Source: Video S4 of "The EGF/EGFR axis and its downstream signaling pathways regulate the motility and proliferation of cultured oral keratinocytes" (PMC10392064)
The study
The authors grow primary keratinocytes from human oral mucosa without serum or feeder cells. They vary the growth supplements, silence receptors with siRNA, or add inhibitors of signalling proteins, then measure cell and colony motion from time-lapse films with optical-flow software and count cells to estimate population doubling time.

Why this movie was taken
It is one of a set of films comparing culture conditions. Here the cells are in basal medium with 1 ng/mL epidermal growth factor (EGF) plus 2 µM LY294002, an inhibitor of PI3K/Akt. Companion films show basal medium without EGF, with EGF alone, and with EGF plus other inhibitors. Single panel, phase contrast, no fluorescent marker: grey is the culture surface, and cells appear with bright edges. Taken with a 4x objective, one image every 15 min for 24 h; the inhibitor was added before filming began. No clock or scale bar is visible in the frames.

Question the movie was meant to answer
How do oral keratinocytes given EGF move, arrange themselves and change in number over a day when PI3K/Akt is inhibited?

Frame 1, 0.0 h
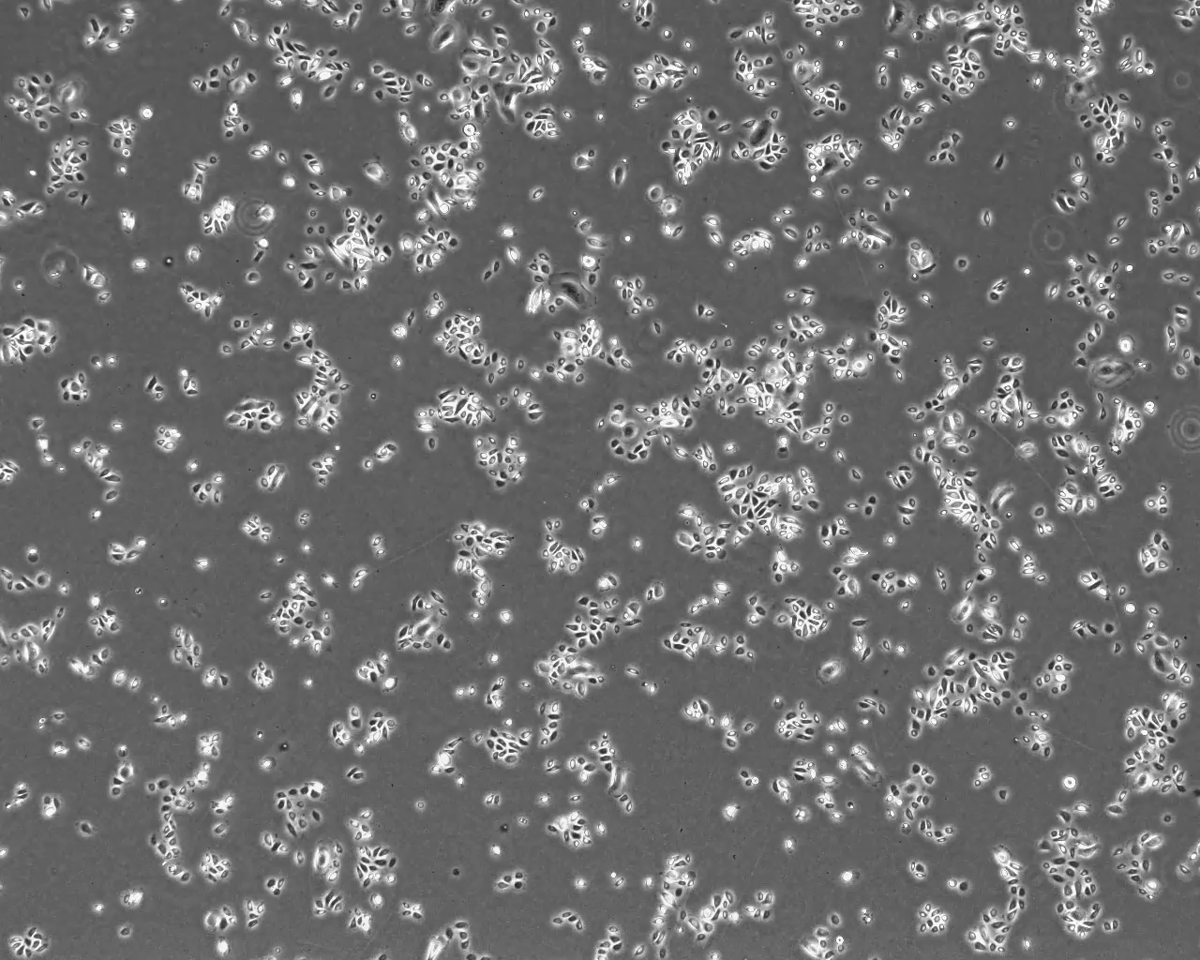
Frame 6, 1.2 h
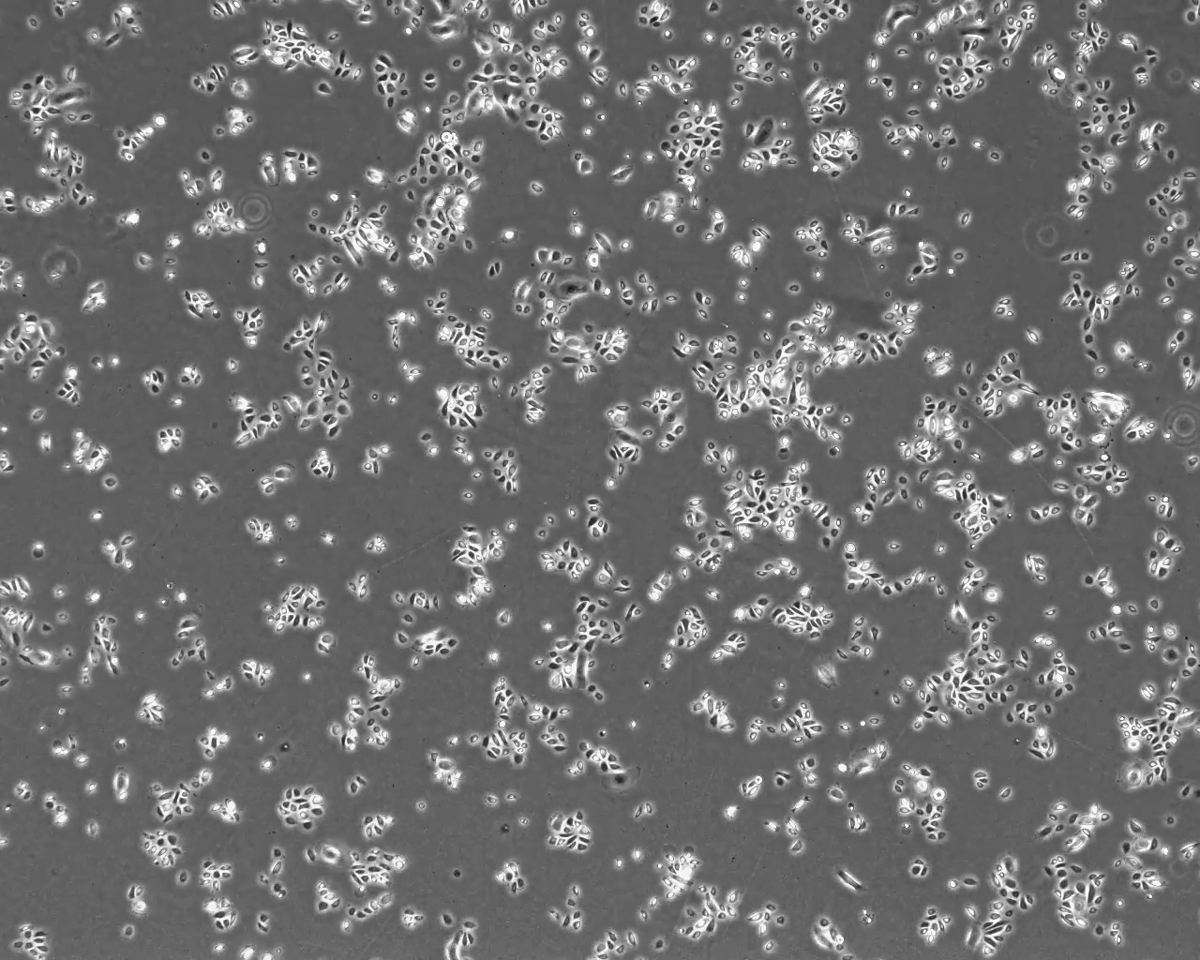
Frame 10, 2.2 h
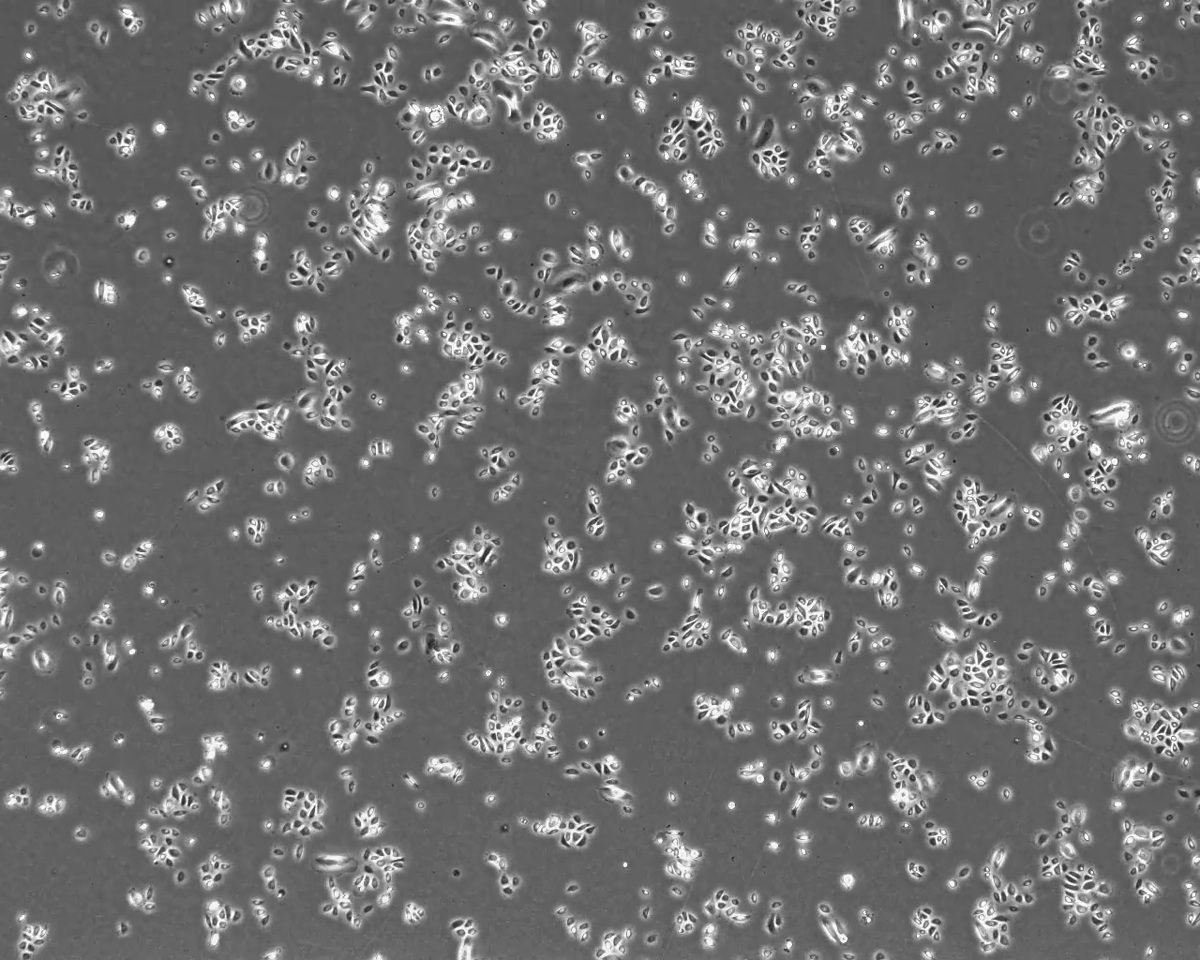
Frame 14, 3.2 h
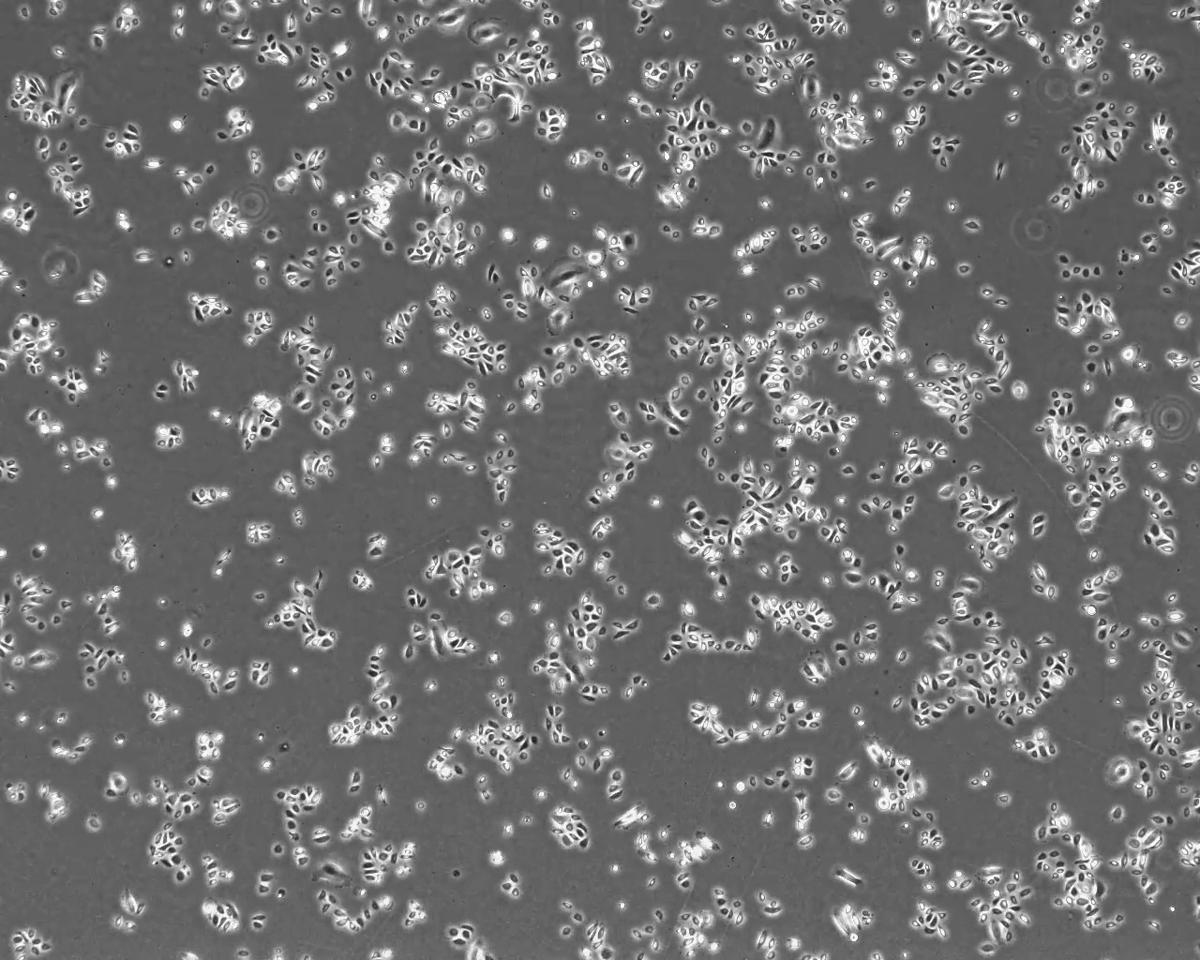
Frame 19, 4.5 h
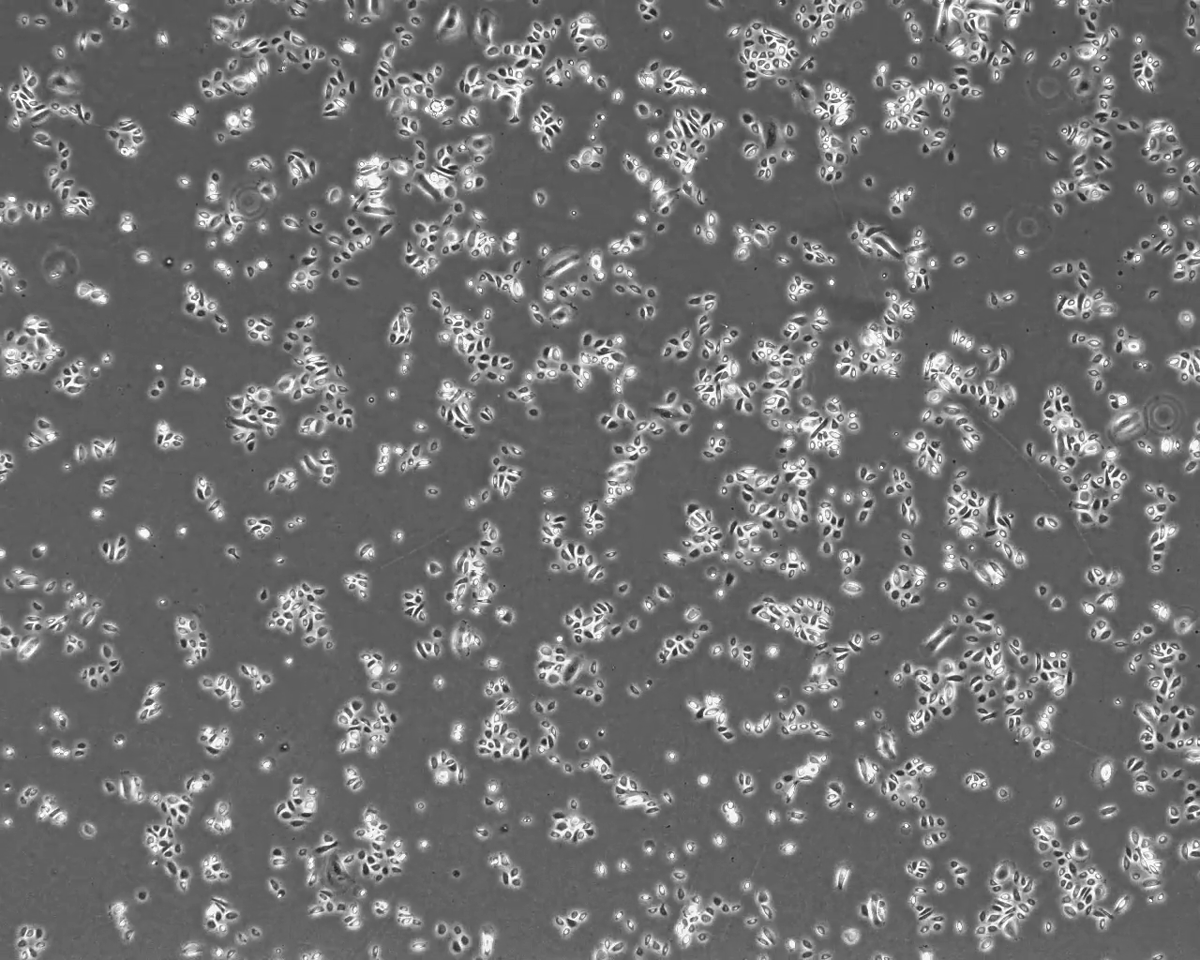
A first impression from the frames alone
Migration is steady for about 10 h, then falls by about a third while divisions continue. Seen: the notes record no slowing through 7.5 h, a 10-20% drop by 13.2 h, about a quarter by 18.2 h and about a third by 22.8 h, with resolvable divisions up to 23.2 h. Known: PI3K and mTOR, both affected by LY294002, support protrusion and growth. Inference: a delay this long fits slow depletion (receptor or integrin turnover, mTOR-dependent synthesis, EGF consumption) better than an immediate block of leading-edge PI3K. Because divisions remain visible, motility may be more sensitive than the cell cycle. The notes report a smaller and later decline in EGF-only cells at comparable density, so crowding is not the whole cause.

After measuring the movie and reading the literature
Cells slow under PI3K block, even when sparse
In one film, mouth-lining cells given EGF plus a PI3K blocker slow by roughly a third over a day while their estimated number keeps rising; the paper already plots such a decline, and what is added is that sparse regions slow too, as they also do with two other blockers, while the EGF-only film has too few sparse cells left to be a firm comparison.

What cannot be tested comes first. There is one LY294002 film, no vehicle film and no medium change, so the cause of the slowing is inference. The best control, EGF alone, becomes so crowded that few sparse cells remain late in its film.

The observation holds. Cells in EGF plus LY294002 slow by 36-37% by optical flow, and cell-sized separate objects slow by 24-31%. Separate objects slow in 16 of 16 tiles. Drift and repeated frames were excluded. The steady phase lasts about 5-7 h rather than 10 h, and a break is barely better than a straight line for objects. Estimated cell number rises about as fast in the second half as in the first by the main detector, although a bright-cell count rose less in the second half. I could not score individual divisions.

Crowding is not the whole cause in this film. At local coverage 0.35-0.5, flow falls from 3.41 to 2.19 px per frame, in 16 of 16 tiles. A stricter object test is weaker: -21%, interval 11-31%, but only 9 of 14 tiles slower, and -14% among moving objects. Part of the fall is therefore more stuck cells.

The contrast with EGF alone is suggestive only. Its sparse regions slow by 10%, in 3 of 5 tiles, with 47 late objects, and its dense regions slow as much as LY. Nor is the effect specific to PI3K: sparse slowing occurs with PP2 (15/16 tiles) and U0126 (10/10), while PD168393 (1/15) and no-EGF (2/7) mostly do not slow. A decline common to cultures with EGF and unblocked EGFR, including EGF depletion, stays possible.

The first reader's delay argument fails. The Methods put 36 h or more between adding the inhibitor and filming, so the plateau is not a lag in drug action. The claim that motility is more sensitive than the cell cycle is not supported either, since the paper reports a doubling time of about 4.2 days with LY against 1.7 with EGF.

The decline itself is printed. Fig. 4A plots ten-sample means of about 38.5 to 32 um/h with LY and 47 to 38 with EGF (read by eye), similar fractions. I also viewed Figs 3, 5, 6 and S1-S3. The nearest outside paper opened, PMC8128884, shows that starting confluency sets whether speed rises or falls. Four title-and-abstract searches found no density-sorted time course under PI3K inhibition.

What is left is small: one film in which sparse cells also slow.

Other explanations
1) A decline shared by EGF-containing cultures that is not PI3K-specific (medium ageing, phototoxicity, EGF use, drug handling) (25%). For: EGF, LY, PP2, U0126, LLL12 and PF-562271 mean curves all decline; sparse slowing in U0126 and PP2. Against: EGF-only sparse regions slow little (-10%, thin data); no-EGF and PD168393 do not slow. EGF depletion is a special case and cannot be excluded: all slowing films contain EGF with EGFR not directly blocked.
2) Crowding alone (15%). For: coverage rises 27%; the EGF and LY mean curves fall by similar fractions (about 20% and 17%, read by eye); dense EGF bins fall as much as LY. Against: LY sparse bins fall 34-38% by flow.
3) Accumulating dead or stuck cells (13%). For: objects moving under 2 px rise 35% to 52%; moving-only sparse objects fall just 14%. Against: flow over whole clusters falls in 16/16 tiles.
4) Drift, focus or repeated frames (under 2%): a check.

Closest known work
PMC10392064 (source, passages and figures opened): same decline plotted as a ten-sample mean; no density-sorted or single-object analysis in what I read.
PMC8128884 (passages opened; nearest outside paper: oral keratinocytes, optical flow, same method): speed over 4 h declines when started at 70-90% confluency, is unchanged at 50%, rises slightly at 30%. Same: density sets the time course. Differs: no inhibitor, 4 h only. Left as new: slowing at fixed sparse local coverage in one LY film.
PMC3597073 and PMC3224383: search openings only, not opened; PI3K blockade and cancer-cell migration.

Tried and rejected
Mitosis counting from transient bright round cells: mostly non-dividing cells and debris, not used. First detector marked halos, replaced. Checks gave no output. Whole-frame difference not relied on. Unfiltered object mean (-44%) rejected as effect size. My earlier wording that EGF-only sparse cells do not slow was withdrawn: the tile test has 5 usable flow tiles (3 slower, overall -10%) and 1 usable object tile. The rise of separate EGF objects (5.30 to 6.05) is partly selection, as median object area falls 246 to 193 px2 and numbers drop 1794 to 353. Optical flow likely underestimates large steps; positive control: it ranks EGF and U0126 fast, PP2 slow, as in the paper.

